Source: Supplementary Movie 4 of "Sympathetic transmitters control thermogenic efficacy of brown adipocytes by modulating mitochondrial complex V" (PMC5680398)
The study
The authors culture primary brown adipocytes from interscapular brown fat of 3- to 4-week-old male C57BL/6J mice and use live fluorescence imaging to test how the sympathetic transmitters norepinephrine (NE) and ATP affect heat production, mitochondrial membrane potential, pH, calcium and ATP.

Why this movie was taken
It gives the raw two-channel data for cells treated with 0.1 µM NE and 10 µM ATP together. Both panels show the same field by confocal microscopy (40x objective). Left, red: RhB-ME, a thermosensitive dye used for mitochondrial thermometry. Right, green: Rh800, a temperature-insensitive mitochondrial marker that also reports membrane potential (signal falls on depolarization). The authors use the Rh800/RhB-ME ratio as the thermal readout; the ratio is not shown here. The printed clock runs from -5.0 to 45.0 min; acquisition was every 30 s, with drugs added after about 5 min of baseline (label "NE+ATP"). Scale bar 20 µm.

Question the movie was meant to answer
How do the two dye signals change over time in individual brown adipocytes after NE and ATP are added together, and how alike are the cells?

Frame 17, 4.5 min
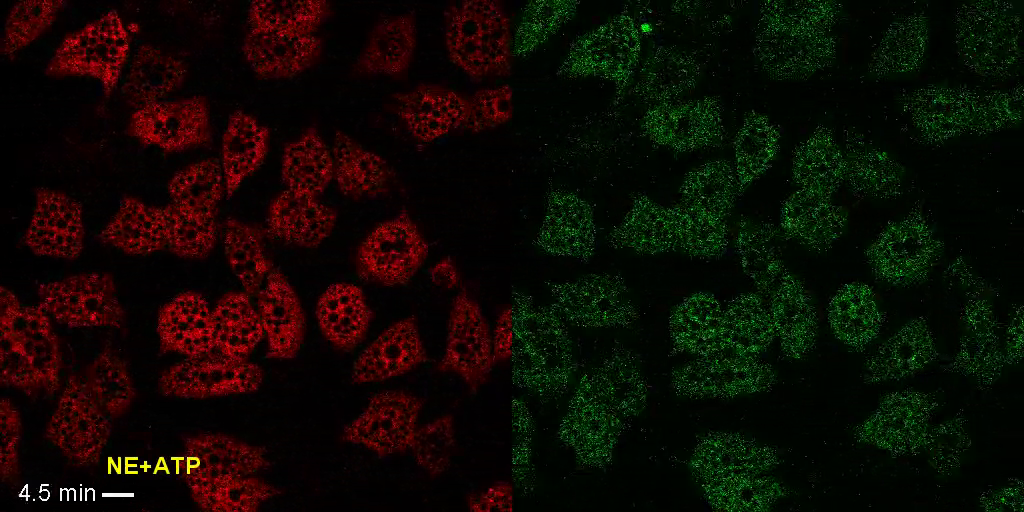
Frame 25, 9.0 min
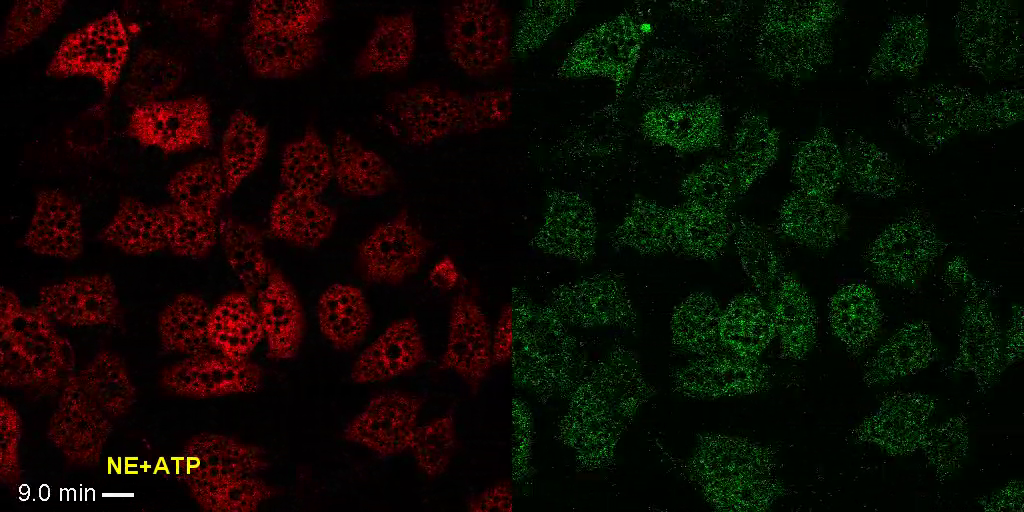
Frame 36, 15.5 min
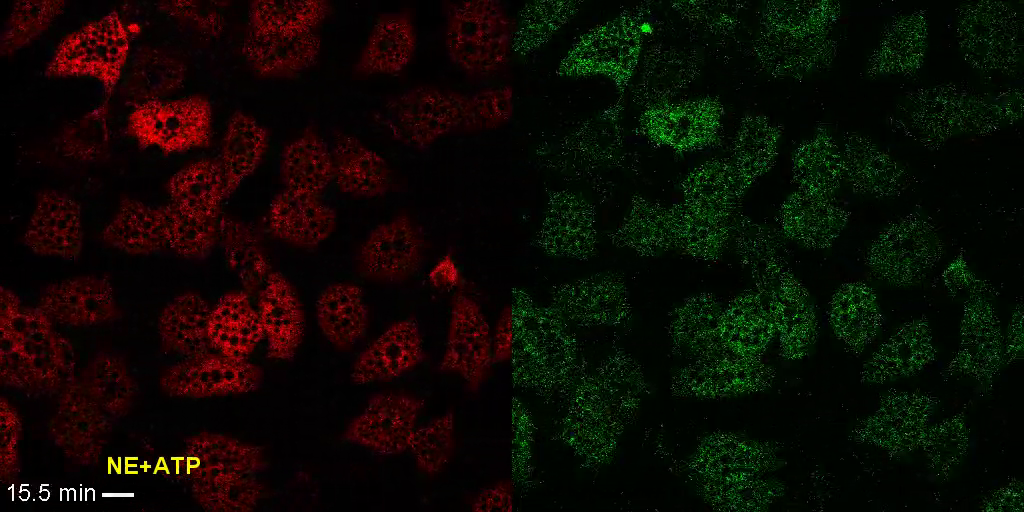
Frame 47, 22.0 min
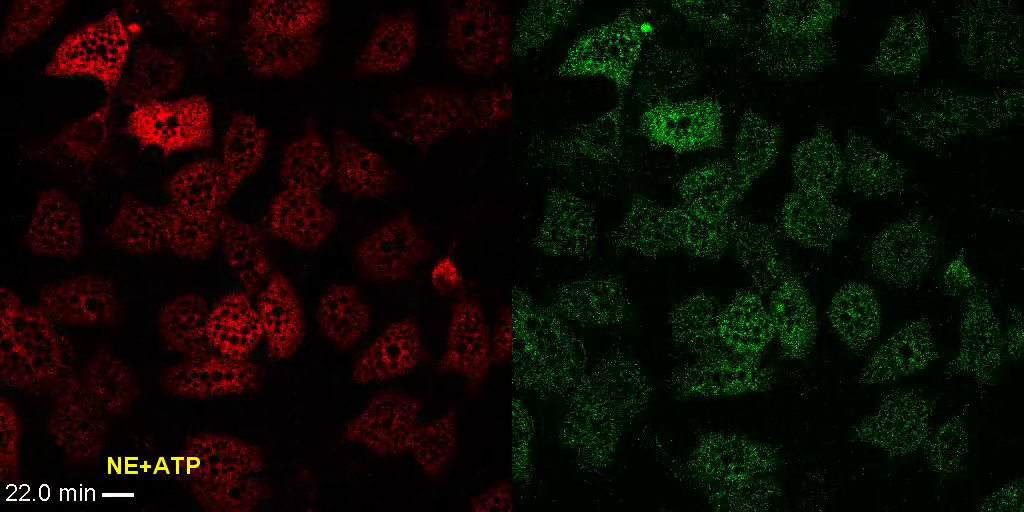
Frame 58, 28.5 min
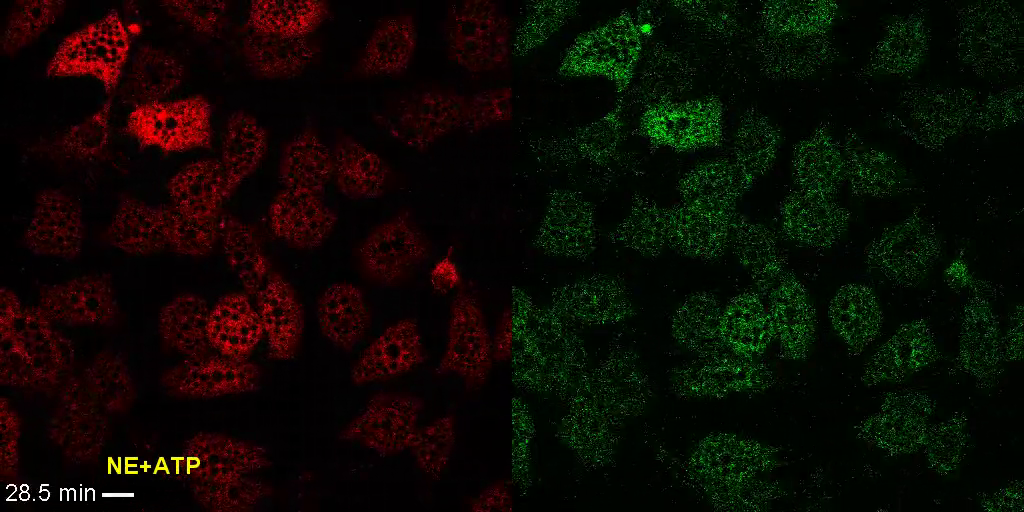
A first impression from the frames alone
RhB-ME leaves before Rh800 during collapse, so the thermal ratio rises when a cell depolarizes. Seen: in the early dimmer, RhB-ME drops more than 40% while Rh800 is only about 10% down. In the late cell, RhB-ME is nearly gone while Rh800 is still fading. Known: the Rh800/RhB-ME ratio is read as warming only if both dyes respond alike to potential. Inference: different release kinetics or residual binding would create a false heat signal at the moment of collapse, and a slower version could feed the field-wide ratio rise. This bears directly on the authors' readout.

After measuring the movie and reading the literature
One mitochondrial dye falls before its reference dye
In the two fields of brown fat cells that could be measured, the heat-sensitive dye drops earlier and at first further than its reference dye when a cell's mitochondria lose voltage, so the published 'heat' ratio jumps at that moment; whether this is dye behaviour or real heat cannot be settled from the movies.

First, what is missing: no movie depolarizes cells at clamped temperature, so the cause cannot be decided here.

Brown adipocytes hold two positively charged dyes in their mitochondria. RhB-ME dims with warmth, Rh800 does not, and their ratio is read as heat. That works only if both follow voltage equally.

The observation holds. In the early dimmer RhB-ME was at 0.51 while Rh800 was at 0.85, and the ratio peaked near 1.76 before sliding to 1.24. The late cell of the connected group went from 1.68 to 2.3 with flat neighbours, though its time order alone is not significant (lag 0.5 frame, p=0.09). Across cells, the ratio rose more than 10% after the fall in 19 of 19 cells here and 16 of 17 in the norepinephrine-only movie. With dye gain left free, Rh800 was later in 19 of 21 and 15 of 18 falls, but by a median of only 1.25 and 0.62 frames. The authors' own ratio movies show the jumps.

So timing is real but short. Most of the jump arises because Rh800 at first falls less. Under norepinephrine alone it then catches up: 16 of 17 cells come down and 11 of 17 end within 10% of their starting ratio. During this decay Rh800 fell more than RhB-ME in 15 of 16 cells, and RhB-ME recovered in none. Cooling alone would bring RhB-ME back. This favours uneven dye release, at about 50%. By the authors' calibration of 3.5% per degree the peaks would mean roughly 6 to 16 degrees; another thermometer reports about one degree or more.

Several results go the other way. RhB-ME was still falling in 15 of those 16 cells, so cooling plus further voltage loss is possible. A symmetric lag predicts 0.90 in brightening cells, which stay near 1.00, though 10 of 11 of them also lag slightly. With norepinephrine plus ATP no cell of 19 returns within 10%, so the reader's extension to the field-wide rise is not supported as a full account. Only one dish per treatment exists.

The paper's text and Figures 1-4 were all examined. Figure 1f plots the ratio against Rh800 as thermogenesis, dips are called endothermic, and dye timing is not compared. Nearest is the same group's 2022 paper, which admits a diffusion mismatch for TMRM but exempts RhB-ME by molecular weight. What is new is raw evidence, in two fields, that the RhB-ME pair is also mismatched during collapse or else reports very large heat.

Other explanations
1. REAL HEAT at UCP1 opening (authors' reading), about 30%. For: rise on falling but not on brightening cells; sustained in NE+ATP (12 of 19 cells do not fall back); NE+SR-59230A flat. Against: 6-16 K by their calibration; no R recovery in 0 of 16 while the NE ratio decays, unless voltage fell further.
2. STEADY GAIN DIFFERENCE between dyes, or a non-mitochondrial Rh800 signal, about 20%, and perhaps part of Movie 4. For: initial gain about 0.7; Movie 4 slope dlnG/dlnR 0.6-0.84. Against: Movie 2 slope goes from 0.62 to 1.1; gain about 1.05 on rises.
3. BACKGROUND, CLIPPING, DISPLAY SCALING, under 10%: offsets and ROI sizes leave the effect; the authors' own ratio shows it. Late q in dim cells is sensitive.
4. FOCUS or BLEACHING, under 5%: neighbours flat; timing per cell. ATP alone reaches only about 1.07.
5. SPECTRAL BLEED or energy transfer between the dyes: not tested.

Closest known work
Nearest: PMC9449420 (opened at passages and 12,000 characters), same laboratory. It says TMRM's extra ratio response (~23%) may come from faster diffusion than Rh800 on depolarization, but that RhB-ME matches Rh800 (mass differs 0.4%) and suits quantitative work. Same: the confound. Left as new: in raw RhB-ME/Rh800 data, RhB-ME falls first and further, in 19 of 21 and 15 of 18 falls.
PMC5719795 (opened): method paper; assumes the ratio cancels voltage by Nernst equilibrium; 3.5%/K calibrated in solution. No in-cell constant-temperature depolarization control in the text read; its supplement was not available to me.
PMC5635136 (opened at keywords): polymer thermometer, about 1 °C or more in brown adipocytes with FCCP or NE.
PMC12934980 (opened at keywords): preprint warning that membrane potential can distort such probes; cites the 2017 method among probes.
PMC6117307, PMC9823591: abstracts only.

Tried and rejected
Symmetric lag for all cells: predicts q 0.90 in brightening NE cells, seen 1.00. Lag as the whole cause: gain-free lag is only 0.62 and 1.25 frames. Fall-only lag: not supported, brightening Movie 2 cells also lag (10 of 11), while Movie 4 brighteners are mixed (3 later, 2 earlier). First common-lag fit in Movie 4: +2 frames, bootstrap -1 to 3, not decisive. Reader's 'slower version feeds the field-wide ratio rise': not supported as a full account, since 0 of 19 Movie 4 cells return within 10% and the log-log intercept of 0.18-0.36 means a raised q even at zero R change. Two Movie 4 fits hit the +8-frame search limit (W, AF) and one the -6 limit (AI, a brightening cell with a late dip); they count as fitted, not as good lags. My first report gave the late connected cell a lag without this test and put 65% on release; both are narrowed. A first ROI set and one colour-bar decode failed and were redone.

